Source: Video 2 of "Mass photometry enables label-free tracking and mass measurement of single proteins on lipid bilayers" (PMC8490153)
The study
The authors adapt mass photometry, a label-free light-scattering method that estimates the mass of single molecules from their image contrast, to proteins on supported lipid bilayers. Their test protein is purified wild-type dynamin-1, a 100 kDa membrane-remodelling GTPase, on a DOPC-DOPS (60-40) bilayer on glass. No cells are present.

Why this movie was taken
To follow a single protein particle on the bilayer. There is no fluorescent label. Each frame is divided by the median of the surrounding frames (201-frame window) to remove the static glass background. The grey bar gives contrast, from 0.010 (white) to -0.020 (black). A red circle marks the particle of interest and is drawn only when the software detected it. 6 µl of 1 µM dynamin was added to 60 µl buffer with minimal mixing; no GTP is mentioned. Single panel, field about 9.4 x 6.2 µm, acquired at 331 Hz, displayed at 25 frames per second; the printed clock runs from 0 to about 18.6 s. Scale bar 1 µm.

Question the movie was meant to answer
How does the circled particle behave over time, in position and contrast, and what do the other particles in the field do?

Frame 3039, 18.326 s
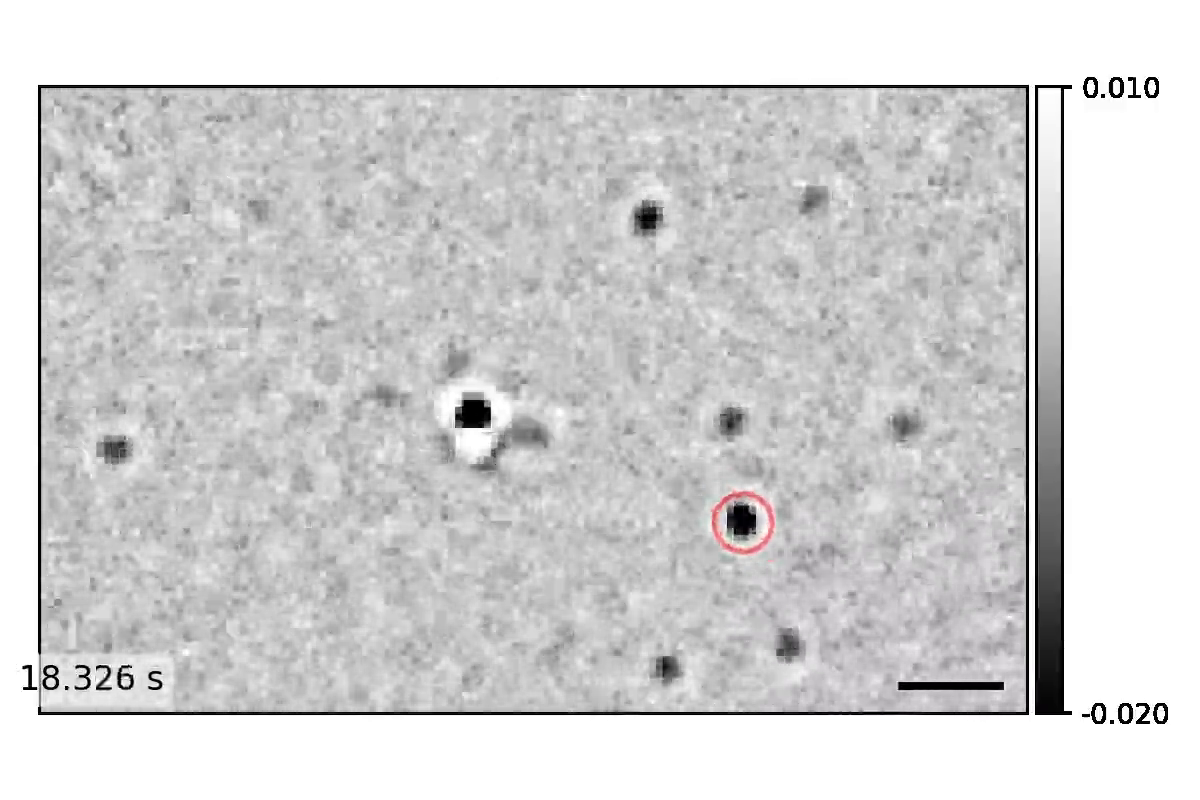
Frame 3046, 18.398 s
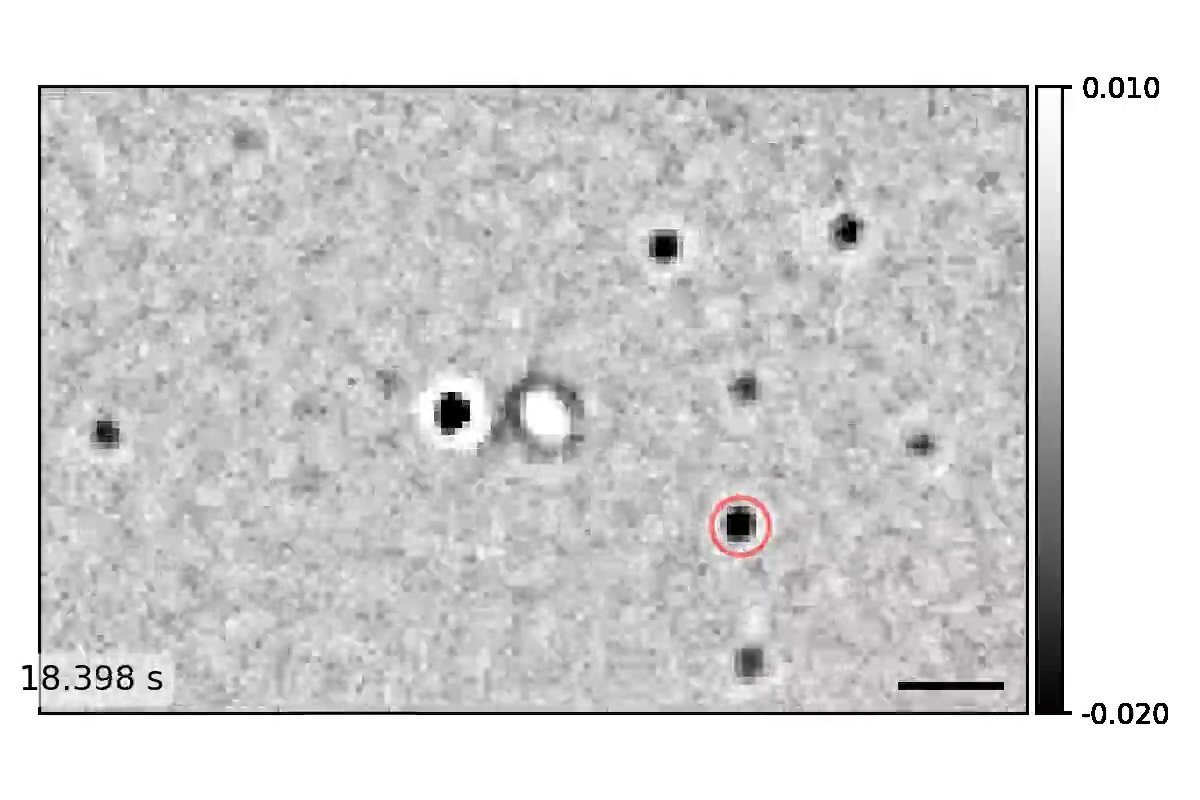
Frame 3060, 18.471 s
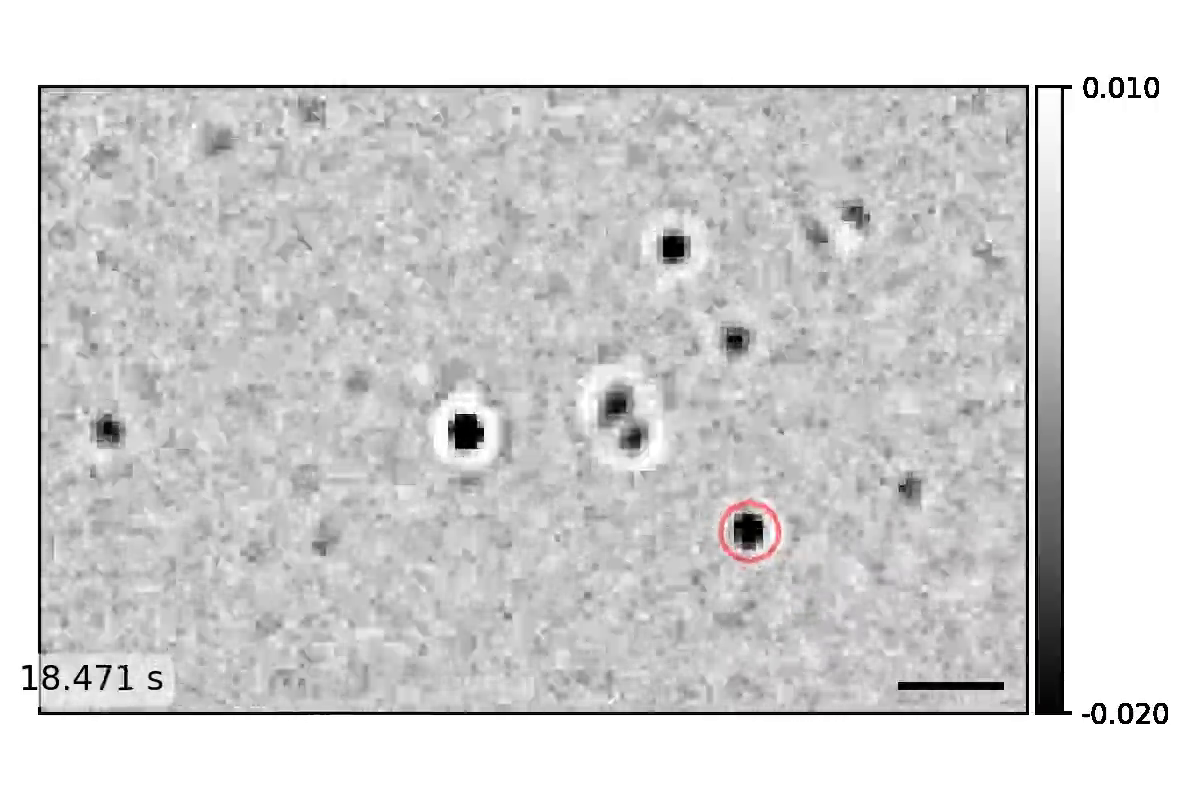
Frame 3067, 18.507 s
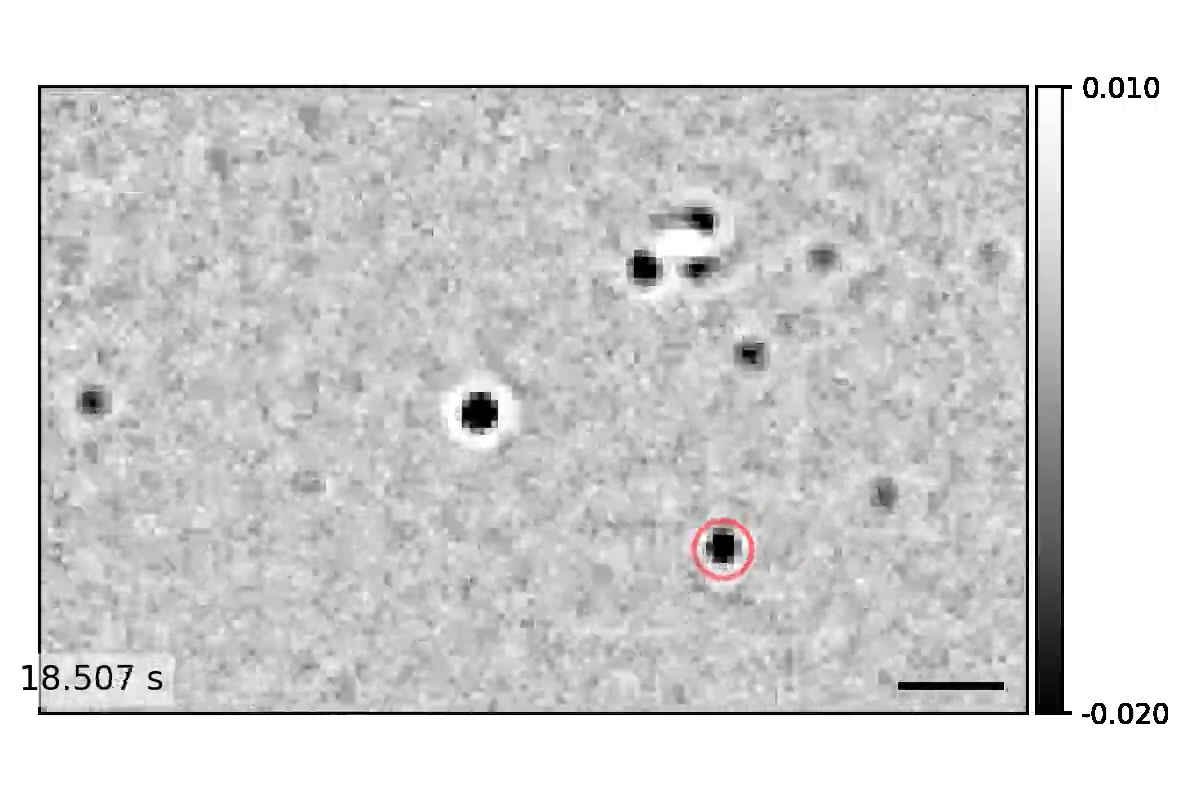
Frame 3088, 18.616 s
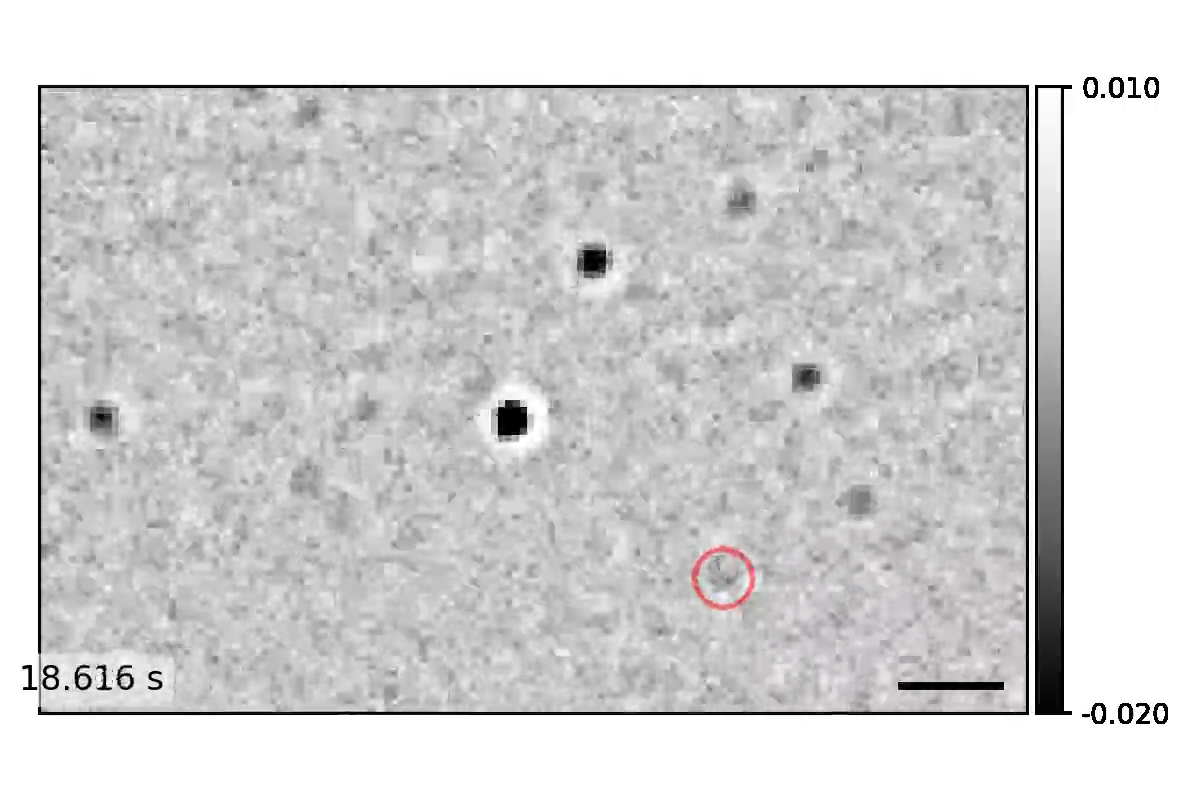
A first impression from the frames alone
The complex drops from saturated contrast to a trace within 36 ms, with no bound fragments left nearby. Seen: the circled spot is saturated dark through 18.579 s. At 18.616 s only a trace near noise level lies in the circle, about 0.35 µm away, and no new light spots surround the site. Inference: all membrane contacts may release together while the stalk contacts hold, so the oligomer leaves as a unit. The residual circle may instead mark a small bound remnant, or a wrong link to noise in the last frame. Moderate confidence, because only one sampled frame follows the loss.

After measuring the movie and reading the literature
Protein cluster abruptly leaves artificial membrane, as expected
After more than 18 seconds on an artificial membrane, one ten-subunit dynamin cluster is gone within 36 milliseconds; the faint mark left in the circle cannot be told from noise, the paper already plots the drop, and whether the cluster left in one piece cannot be decided.

What cannot be tested comes first: one frame follows the loss, frames are 36 ms apart, and the grey scale clips at -2%. The number of steps, any loss between about 0.5 and 1 MDa, and which protein contacts let go are all beyond this clip.

What is seen is as the first reader said, for one particle. The circled dynamin complex, about 1 MDa in the paper, is clipped dark in frame 3079. In 3085 its darkness is 0.18%, the lowest of 506 circled frames. Neighbours remain, though one dims slightly; the site is well inside the field and no unmatched bright particle appears. So focus loss or exit is unlikely.

The mark left in the circle fits to about 0.15 MDa, where the paper reports particle-like background on bare bilayers. A fixed empty point is rarely this dark (0.7%), but the tracker searches four pixels around, and then 9.9% of empty patches match. A weak spot was already present about 0.6 um away in 3079. Such neighbours are common, 20 of 64 circled frames after 2700, so it is no sign of shedding, but the tracker could have jumped to it.

The simplest reading is that the protein unbound into solution. Four other isolated spots in this movie also vanish between sampled frames, among 663 checked steps; eight partial drops were flagged too, at least one of them a small spot leaving a faint trace. At 3 ms sampling, two single spots in Video 4 vanish cleanly, two cases are ambiguous, and one in Video 3 goes the other way: a dark spot elongates, becomes two, and both are gone within two frames. That event may be two particles that met and parted, since the spot had tripled in darkness six frames before it split. It still shows that an abrupt loss at 36 ms need not be release of one unit.

The source paper largely covers this. Fig. 1e plots the trace with final points falling to roughly 0.15 MDa, the legend says sub-tracks were joined by inspection, and track ends are analysed as first-order unbinding. Surface splitting is reported as under 1 in 1,000 trajectories. The companion MinD study scores 'full membrane release' at track ends.

The observation is real and ordinary. Release as one piece is somewhat likelier than not (about 60%, inference); the stalk-contact mechanism is untested. Raw, unclipped frames around 9950-9990 and after would settle it.

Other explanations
1. Stepwise shedding or splitting on the bilayer inside 36 ms: about 25%. For: the Video 3 event above (1 of 5 candidates at 3 ms), though that spot had itself tripled in darkness at frame 12 from a weaker one, so it may be two particles meeting and parting. Against: under 0.1% of trajectories split.
2. Bound dimer left in the circle: about 10-15%. Fitted mass 0.15 MDa; but protein-free bilayers show features at about 150 kDa and the search-adjusted chance is 10%.
3. Relink to the weak neighbour of 3079: about 25%; about 0.4 um from the trace, within a dimer's diffusion in 36 ms; such neighbours are common late in the movie (20 of 64 frames).
4. Defocus: rejected; three of four bystanders hold or gain contrast, one dims slightly.
5. Exit or displacement elsewhere in the field: rejected at this sampling.
6. Compression residue in the drawn ring: smeared texture is seen and may add to the trace.

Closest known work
PMC8490153 (source, opened): same particle and drop in Fig. 1e, plus dissociation rates by oligomer; no step count for release. PMC8490154 (opened at its dissociation passages): MinD/MinDE on bilayers, with 'full membrane release (rl)' scored at track ends, about 10% of MinD trajectories changing mass on the way, and MinDE leaving in complexes above 350 kDa. Same: oligomers leaving a bilayer whole, by mass photometry. Differs: protein and nucleotide chemistry. PMC13736520 (found, not opened): tethered particles. Four other searches showed nothing closer in titles and abstracts. Left as new: at most that this one decamer's loss takes under 36 ms.

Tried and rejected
My first report counted 5 clean one-frame losses at 3 ms; wider views leave 2 clean (Video 4 frames 65-66 and 170-171), 2 ambiguous (92-94, where another spot appears nearby; 116-117, where a spot appears to one side) and 1 against (Video 3). Gaussian fits of the clipped spot were unstable, including negative values, and were dropped for the time trace. Frame 2629 is a circle-centre error. Frame 625 is a fast bright-lobed blob. Fig. 1e's last points cannot be resolved frame by frame in the image available.

